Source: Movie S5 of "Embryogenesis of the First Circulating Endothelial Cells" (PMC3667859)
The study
The authors make long time-lapse recordings of living quail embryos cultured outside the egg, to study the origin and behaviour of cells of the early blood vessels and circulation.

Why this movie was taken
It follows cells by their place of origin. A Japanese quail embryo was electroporated at stage HH4- at a chosen site in the primitive streak with a plasmid encoding H2B-GFP, a green fluorescent protein in nuclei. The aim was to label only mesoderm of the embryo proper, not extra-embryonic mesoderm. The label is not specific to any cell type. Left: DIC (transmitted light). Middle: H2B-GFP in greyscale, stated to be a projection of five focal planes at 22.6 h. Right: black in the first and last frames; the individual focal planes at 22.6 h are shown there. Each plane takes about 100 ms. Arrowheads were added by the authors. Ventral view, so the embryo's right is on the left. About 13 min between frames; printed clock 0.0 to 25.3 h. Scale bars 200 µm.

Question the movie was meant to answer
Where do cells labelled in the embryo proper go during about a day of development, and how do they move?

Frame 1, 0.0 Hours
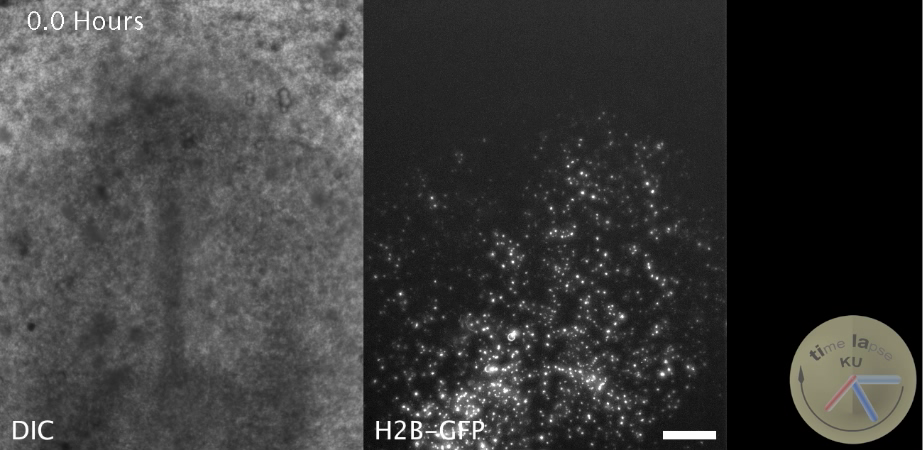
This gastrulating quail embryo is laying down the mesoderm that will build its heart, vessels, somites and body wall. Epiblast cells ingress through the primitive streak, become mesenchymal and migrate outward and forward between epiblast and endoderm, and their position and timing of ingression bias their fate. In avian embryos, some lateral mesoderm cells become angioblasts, which assemble aortae and endocardium in place, while extra-embryonic mesoderm makes blood islands and yolk-sac vessels. H2B-GFP, carried in the nuclei of electroporated cells and their descendants, reports origin rather than identity, so endothelial fate must be inferred from where cells go and how they behave. The experiment asks whether embryo-proper mesoderm stays local or contributes cells that travel farther, perhaps eventually in the circulation.

The labelled cells have already left the streak in large numbers: single nuclei spread on both sides of the midline, crowded posteriorly and thinning toward the head, reaching farther forward on the embryo's left. They are sparse along the dense axial rod seen in DIC, probably notochord or head process, which normally arises from the node. A denser anterior band may be the early head fold. I see no clear somites, heart tube or vessels, so this looks like a pre-circulation stage.

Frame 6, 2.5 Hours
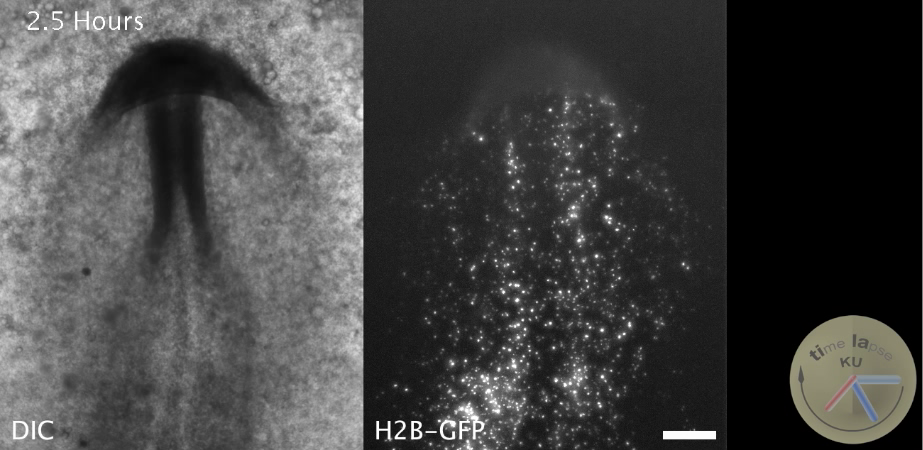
The embryo is turning its flat head region into a three-dimensional one by raising the head fold and bringing the neural folds together. Both are barely visible for the first half hour and take shape by 1.0 h. The crescent then thickens, supporting the earlier head-fold reading. The paired neural folds approach each other and nearly meet anteriorly by 2.5 h, while still diverging toward the tail. In other amniotes, apical constriction, convergent extension and pushing by lateral ectoderm drive this bending; none is resolved here.

The H2B-GFP cells gather medially over the same period: the scattered field narrows and more nuclei line up in two bands along the axis, leaving its midline sparse. Many are probably head and paraxial mesoderm, carried partly by tissue convergence, although active migration could contribute. Nuclei reach the rear margin of the head-fold crescent, still more abundantly on the embryo's left, while many outlying cells remain lateral. No vessels or circulating cells are evident yet.

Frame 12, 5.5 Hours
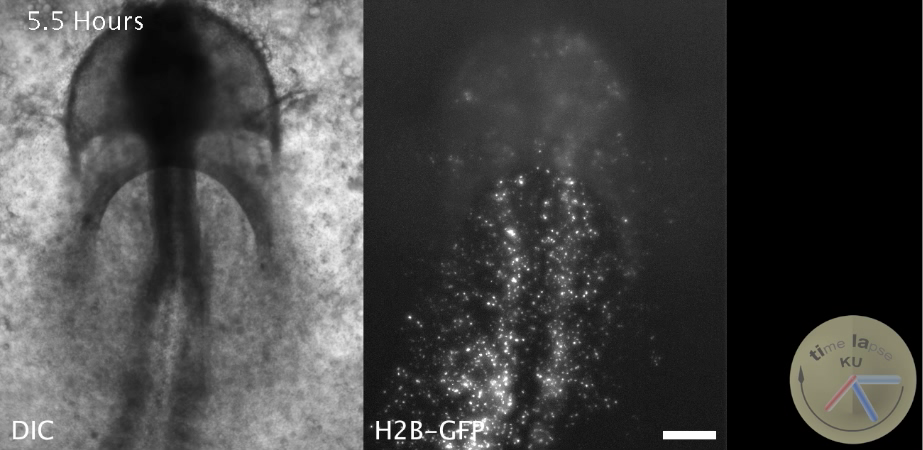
The embryo is now separating its head from the flat blastoderm and enclosing the foregut. The single crescent resolves into a raised head margin and a second arch behind it, probably the anterior intestinal portal. From about 3.5 h this arch deepens and moves some 230 µm tailward as the head extends forward. In avian embryos this folding brings the paired heart fields together beneath the foregut. The neural folds meet progressively farther back, while the anterior neural tissue broadens, probably into brain.

H2B-GFP cells keep consolidating into bands beside the axis, consistent with paraxial mesoderm; some remain lateral. Dim, blurred nuclei now appear within the head and near the arch, so labelled mesoderm extends into these regions. The sharp drop in brightness at the arch probably reflects overlying foregut tissue and focal depth, not cells retreating; the earlier stopping point at the crescent may have been partly optical. I see no heart tube or circulating cells.

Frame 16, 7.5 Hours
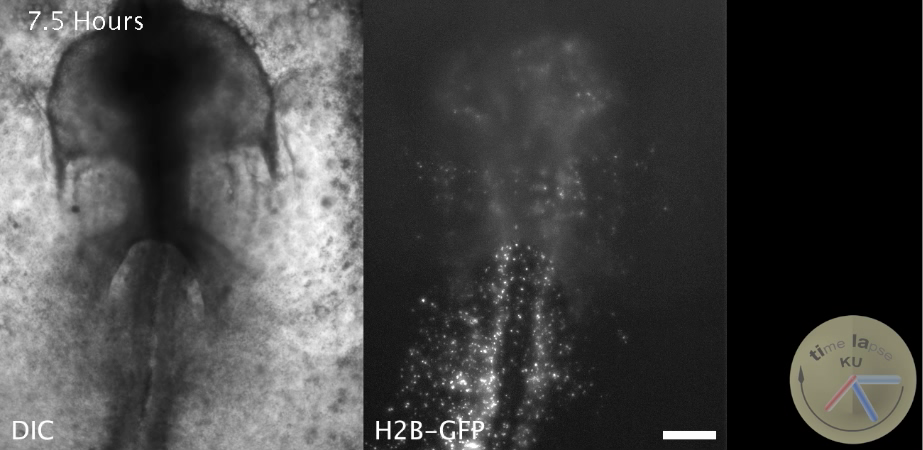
The embryo is lengthening its foregut and bringing its two heart-forming regions together beneath it. The intestinal portal's rim moves another 280 µm or so tailward at a steady pace, and its opening narrows from a wide arch to a tight one, which supports the earlier reading of this arch as the portal. The thick limbs flanking it swing inward into oblique wedges that meet at the midline; these probably contain endoderm and cardiogenic splanchnic mesoderm. In chick, endodermal contraction helps drive this convergence, but the forces are not visible here. The neural folds also close farther back, and the head widens.

The labelled paraxial bands draw closer together, probably compacting with the axis. Nuclei the portal passes become dim and blurred but persist as paired tracks, strengthening the idea that foregut tissue hides them. A few remain lateral beside the foregut, where vessel or heart precursors could arise, but their fate is unresolved. No beating or circulation is evident.

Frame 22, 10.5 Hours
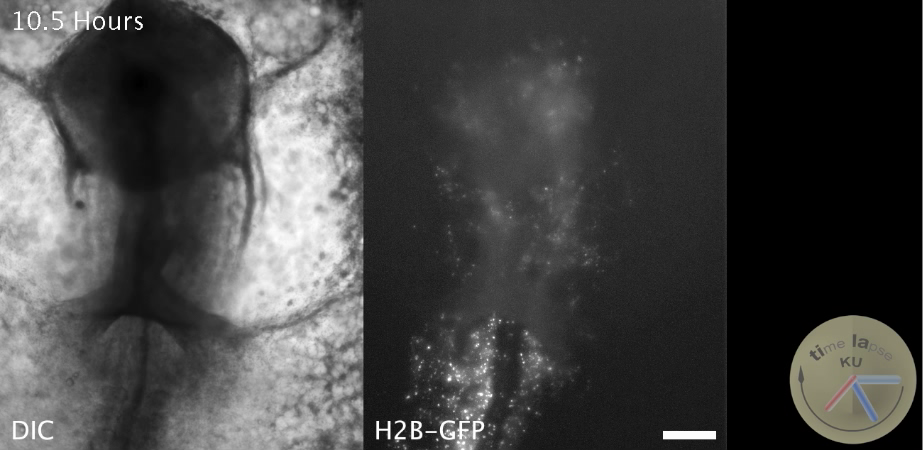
The embryo is still lengthening its foregut, but more slowly, and is starting to segment its paraxial mesoderm. The portal retreats about another 290 µm, its half-hourly step falling from roughly 60 to 35 µm, and its limbs spread from oblique wedges into nearly transverse arms. In avian embryos the heart fields fuse at this level, with the future venous inflow entering along these arms. A grey column now widens beside the foregut on the embryo's left, with a notch above the portal arm from about 10 h. This could be early heart tube or pericardial wall, but no beating is resolvable at half-hour intervals.

Behind the portal, H2B-GFP nuclei beside the nearly empty midline begin to gather into rounded clusters, clearest on the embryo's left by about 9–10 h. These are probably forming somites, which supports the paraxial reading of the bands. Nuclei alongside the foregut persist and spread tailward into loose columns, so embryo-proper mesoderm also populates the flanks where heart and vessel precursors lie. Foregut elongation may carry them passively, with active migration added. A mesh-like texture emerging behind the left portal arm could be early yolk-sac plexus; few labelled nuclei lie that far out.

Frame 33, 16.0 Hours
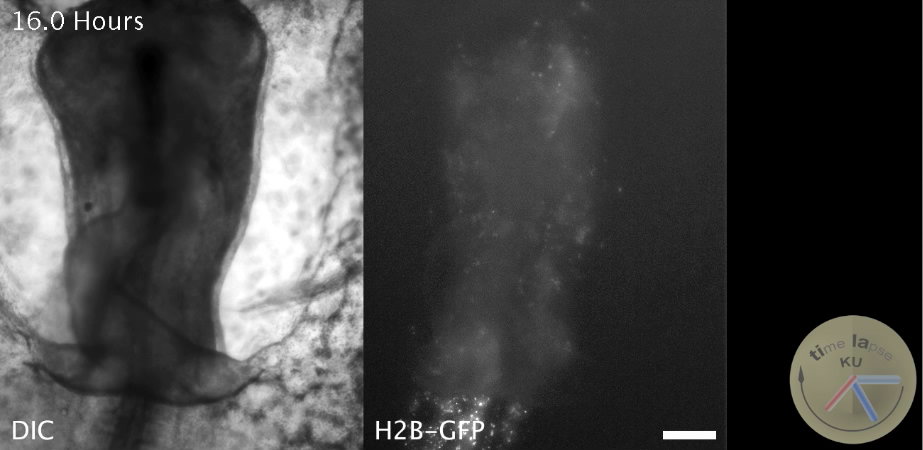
The embryo has assembled a tubular heart and is bending it toward its right. The dark column ahead of the portal broadens by 12.5 h, bows rightward by 14.0 h and forms a rounded bulge at the body's right margin by 16.0 h, matching early avian cardiac looping. In chick, looping begins at HH9–10 (PMC4117980). Its broad base joins the portal arms, probably the forming venous inflow. The grey column on the embryo's left therefore now looks more like pericardial or body wall than heart tube. The portal retreats another 300–350 µm, about half as fast after 12.5 h, and its rim comes to bow tailward.

Behind the portal, the trunk mesoderm is now segmented. Paired blocks flank the neural tube, and on the embryo's left H2B-GFP nuclei form a row of separate rounded clusters, so many labelled cells have entered somites. The somites edge slightly headward as the portal passes over them, and cells it covers dim from view. Farther forward, labelled nuclei persist as dim points along the flanks and around the heart base, but depth and overlying tissue prevent assigning them to endocardium, myocardium or neighbouring mesoderm. The mesh beyond the left arm coarsens, supporting yolk-sac plexus formation. Neither beating nor circulating labelled cells can be established here.

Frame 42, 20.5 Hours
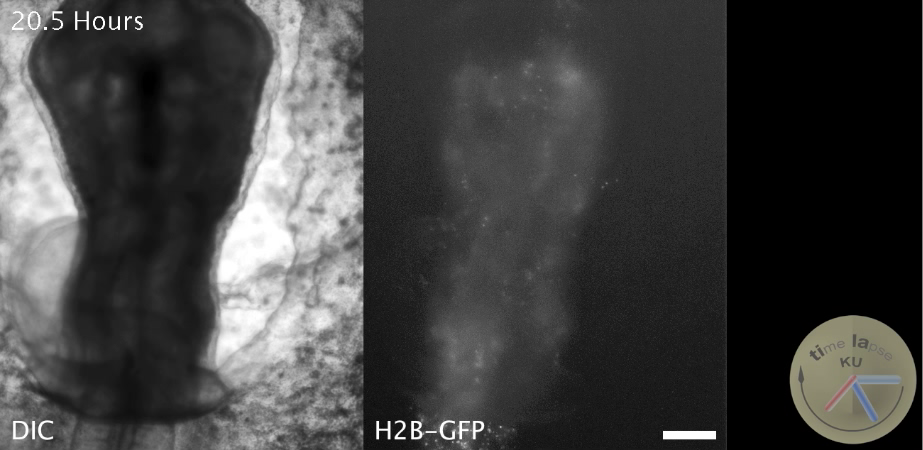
The heart is looping further, pushing out beyond the embryo's right side. The bulge that lay at the body margin at 16.0 h protrudes clearly by 17.0 h and has grown into a broad, translucent sac by 20.5 h, strengthening the looping interpretation. Its pale layered outline probably includes heart wall, cardiac jelly and pericardium, which I cannot separate. The portal shifts only about 65 µm tailward, while the trunk with its labelled somite cells slides some 110 µm headward beneath it. The two still pass each other at about 40 µm/h, so foregut lengthening has slowed but not stopped. The front of the head widens, probably with growing brain and optic vesicles.

By 19.0–19.5 h, dim H2B-GFP nuclei lie over the protruding sac, outside the body's dense tissue. This suggests that embryo-proper mesoderm contributes to the heart or its covering, although the label cannot show which layer.

On the embryo's left, tissue beyond the body closes in on the clear zone, and the yolk-sac mesh behind the arm becomes denser. Blood may be flowing by now, but half-hourly sampling cannot show it.

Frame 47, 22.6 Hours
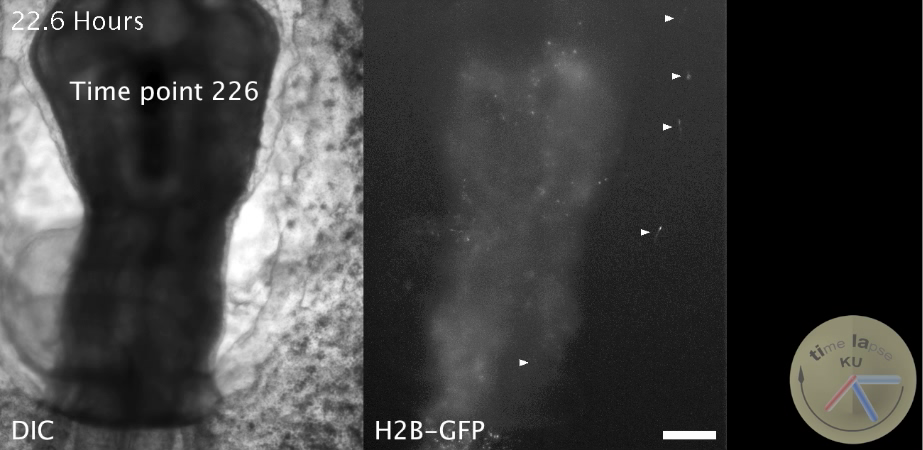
Blood is probably now circulating and carrying cells that came from embryo-proper mesoderm. At 22.6 h, four marked H2B-GFP signals lie over the yolk-sac tissue beyond the embryo's left side, and a fifth is within the body near the heart inflow. None of the outer four is evident at 22.5 h. The lowest of them is nearly 300 µm from the closest labelled nuclei seen then, too far for crawling in minutes. Some are doubled or drawn into short streaks, as expected if a nucleus moves while the five planes are taken in sequence, so they are probably blood-borne cells in yolk-sac vessels. This strengthens the earlier suspicion of flow, but H2B-GFP cannot say whether they are erythroid or another cell type, and where they entered the blood is unseen.

Most labelled nuclei remain in the body. The portal shifts little, while yolk-sac tissue continues to close over the left clear zone.

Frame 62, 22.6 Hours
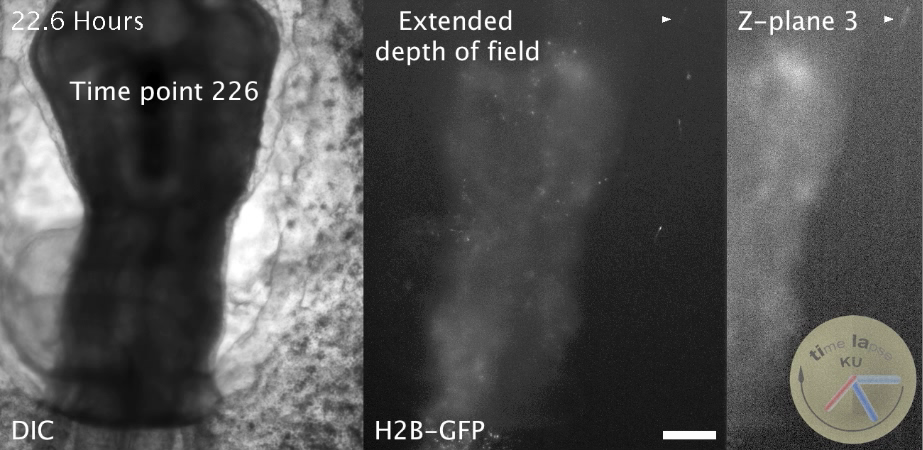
No developmental time passes here: the clock and DIC view are unchanged, and the added panel isolates plane 3 of the same 22.6 h stack. In this roughly 100 ms slice, only the most anterior of the four outer H2B-GFP signals is evident, as a faint elongated mark over the left yolk-sac tissue. The three signals farther tailward are missing, while labelled tissue in the body remains as a diffuse glow.

This fits a cell swept along by blood, present in one plane and elsewhere in the next. The mark is about 80 µm long, several times a nucleus, which would mean nearly 1 mm/s or more if it is motion blur within one exposure, far beyond crawling. Focus is an alternative, since nuclei at other depths could fade from a single plane, and one plane cannot separate the two. The four outer signals I described therefore need not be four cells; one cell could be recorded at successive positions. The remaining planes should show direction and continuity.

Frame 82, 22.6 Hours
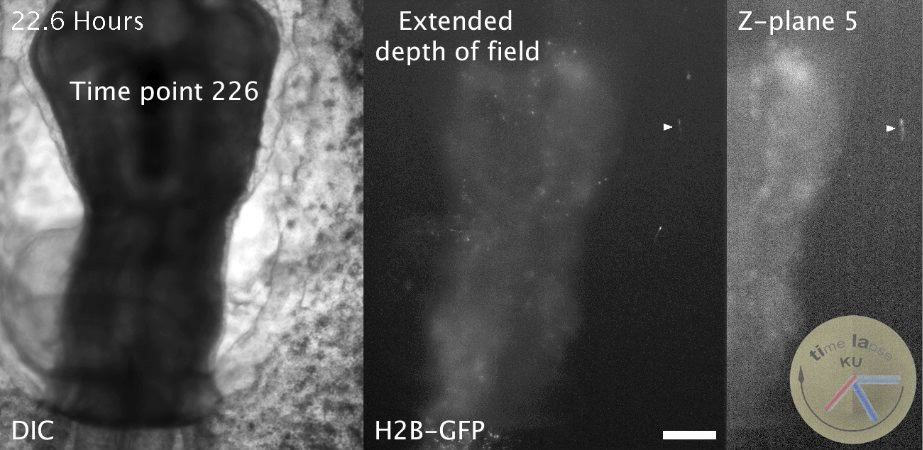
One labelled cell is probably being carried tailward by blood through the left yolk sac, since H2B-GFP signals appear one after another in planes 3, 4 and 5. The mark in plane 3 is gone in plane 4, where a compact signal lies about 200 µm farther tailward. It is gone in turn in plane 5, where a doubled streak some 80 µm long lies nearly another 200 µm on and slightly closer to the body. If it is one cell and the planes were taken in numerical order about 100 ms apart, it travels near 2 mm/s. The unequal streak lengths could reflect pulsatile flow. This direction would suit venous return toward the heart, as in avian anterior vitelline veins, although no vessel is resolved.

Static nuclei at different depths are possible but fit the streak poorly. The most tailward outer signal and the one inside the body are absent from planes 3–5, so they must have been recorded in planes not yet shown. They could be the same cell farther along its path or a second cell.

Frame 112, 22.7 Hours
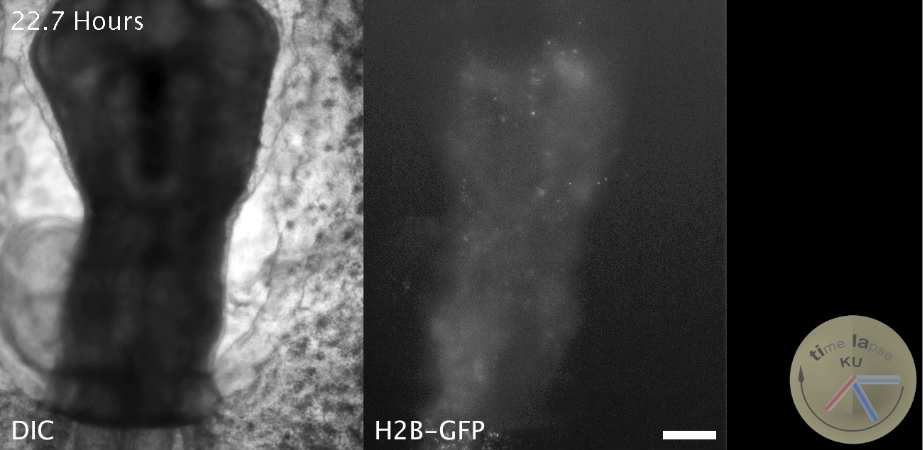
Blood is probably carrying one labelled cell down the embryo's left yolk sac and into the body at the heart inflow. Plane 6 holds only the most tailward outer H2B-GFP signal. Plane 7 holds only the fifth, a faint streak inside the body, left of the midline and some 200–250 µm ahead of the portal rim, where the left inflow limb should join the heart. Each of the five signals thus sits in its own plane, so one cell can account for all of them, although a second cell in plane 7 is not excluded. The steps grow to about 400 µm into plane 6 and at least 670 µm into plane 7. At an even 100 ms per plane that means about 4 and then 7 mm/s, so the cell probably sped up with a heartbeat or where veins converge. The plane 6 streak, about 80 µm long, slants toward the body. The plane 7 streak slants the other way, as if the cell had turned headward and inward, the path expected where a vitelline vein enters the heart.

By 22.7 h the outer signals are gone, while nuclei at the body's left margin remain, which argues against fixed nuclei in the yolk sac. The heart's outline is rounder than at 22.6 h, probably a different phase of its beat. The cell's identity remains unknown.

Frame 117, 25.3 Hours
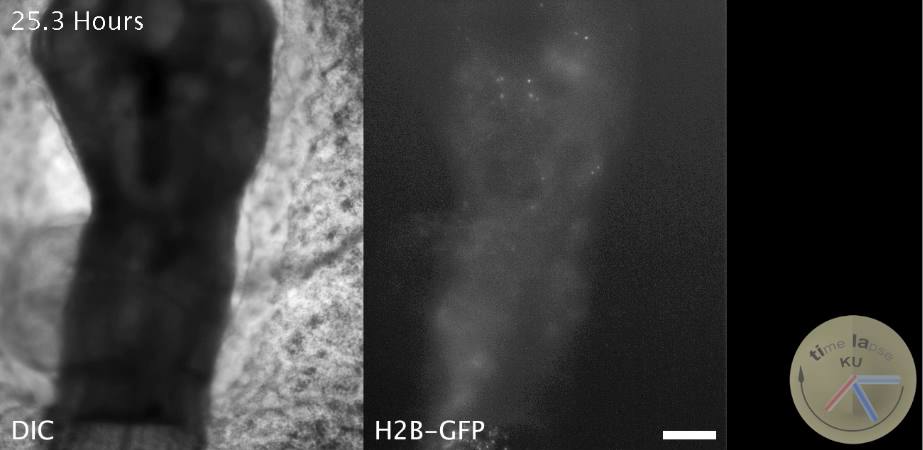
The embryo is keeping most of its labelled mesoderm in place while vascularising tissue closes around it. On the left, the clear zone beside the trunk narrows to a slit by 24.2 h and is nearly gone by 25.3 h. It is probably proamnion, which in chick is mesoderm-free and disappears gradually (PMC3960272). An oblique strand has run across the left yolk sac toward the body since about 14.5–16 h; from 24.2 h it darkens and sharpens as the gap around it closes. It may be a membrane fold or mesodermal edge, or a vitelline vessel, and I cannot match it to the carried cell's path.

The heart's outline shifts back and forth between frames, which fits sampling different beat phases rather than growth, and the portal hardly moves. H2B-GFP nuclei remain in the head, along the flanks and faintly over the heart. No labelled cell reappears over the outer yolk sac, but brief snapshots half an hour apart would miss most circulating cells. Overall, embryo-proper mesoderm mostly stays with the body, while at least one descendant probably entered the bloodstream and reached the heart inflow, its identity and entry point unseen.

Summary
The quail embryo lays down mesoderm through the streak, then uses folding to turn that sheet into a head, foregut and heart. At 0.0 h, H2B-GFP nuclei, which report origin and not cell type, are scattered on both sides of the midline. By 2.5–7.5 h they gather into bands beside the axis, while the head fold rises, the neural folds approach each other and the intestinal portal moves tailward. That lengthens the foregut and, as known from chick, brings the heart fields together. From about 9–10 h the bands break into clusters, clearly somites by 12.5–16.0 h. A probable heart tube bows toward the embryo's right by 14.0–16.0 h and protrudes beyond the body from 17.0 h. Labelled nuclei persist in the head, the flanks and around the heart, dimmed by overlying tissue. At 22.6 h, five successive planes catch H2B-GFP signals stepping tailward over the left yolk sac and then into the body near the heart inflow, probably one cell carried by blood. The outer signals are gone at 22.7 h, and most labelled cells remain with the body through 25.3 h.

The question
The movie answers this partly. Most labelled cells stay in the embryo proper: they gather beside the axis, enter somites and flanks, and elongate with the body, by tissue movement, migration or both. Some lie over the looping heart; in a sibling embryo with the same label, labelled tissue outlines the heart loop. At least one cell probably travels through the yolk-sac circulation back to the heart, shown by planes 3–7 at 22.6 h and by the absence of the outer signals at 22.5 and 22.7 h. Steps of 200 to 670 µm per roughly 100 ms plane fit blood flow, not crawling. Unseen are where and when it entered the blood, its identity and how many cells do this. An embryonic origin also depends on the label having excluded extra-embryonic mesoderm. Some early nuclei lay far laterally, and in chick, streak cells just behind the cardiac region already enter extra-embryonic mesoderm (PMC3521730).

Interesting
First, the carried cell's step grows from about 200 to 400 and then 670 µm, yet three of its streaks stay near 80 µm. The growing steps could mean pulsatile flow or faster flow where veins converge on the heart. The steady streaks could mean that each exposure fills only part of the plane interval, or that planes were unevenly timed. I am moderately confident, as it is one cell. Fast single-plane imaging of the labelled cells with a vessel marker and heartbeat recording would test it.

Second, portal movement slows from about 140 µm/h (5.5–7.5 h) to about 15 µm/h (16.0–20.5 h) while the heart forms and loops. Part of that is the trunk sliding headward; relative to the trunk the fall is from roughly 150 to 40 µm/h. The slowing is clear, but its link to the heart is a guess; the forming inflow might resist further retreat. Cutting the inflow arms or locally inhibiting contraction would test this.

Third, the clear zone beside the body nearly closes on the embryo's left by 25.3 h, while a patch persists on the right, just ahead of the heart bulge. The bulging heart might hold that gap open, yolk-sac mesoderm might invade unequally, or body turning might shift the tissues. I am confident of the difference in this embryo, not its cause. Labelling extra-embryonic mesoderm and endothelium on both sides would distinguish these.

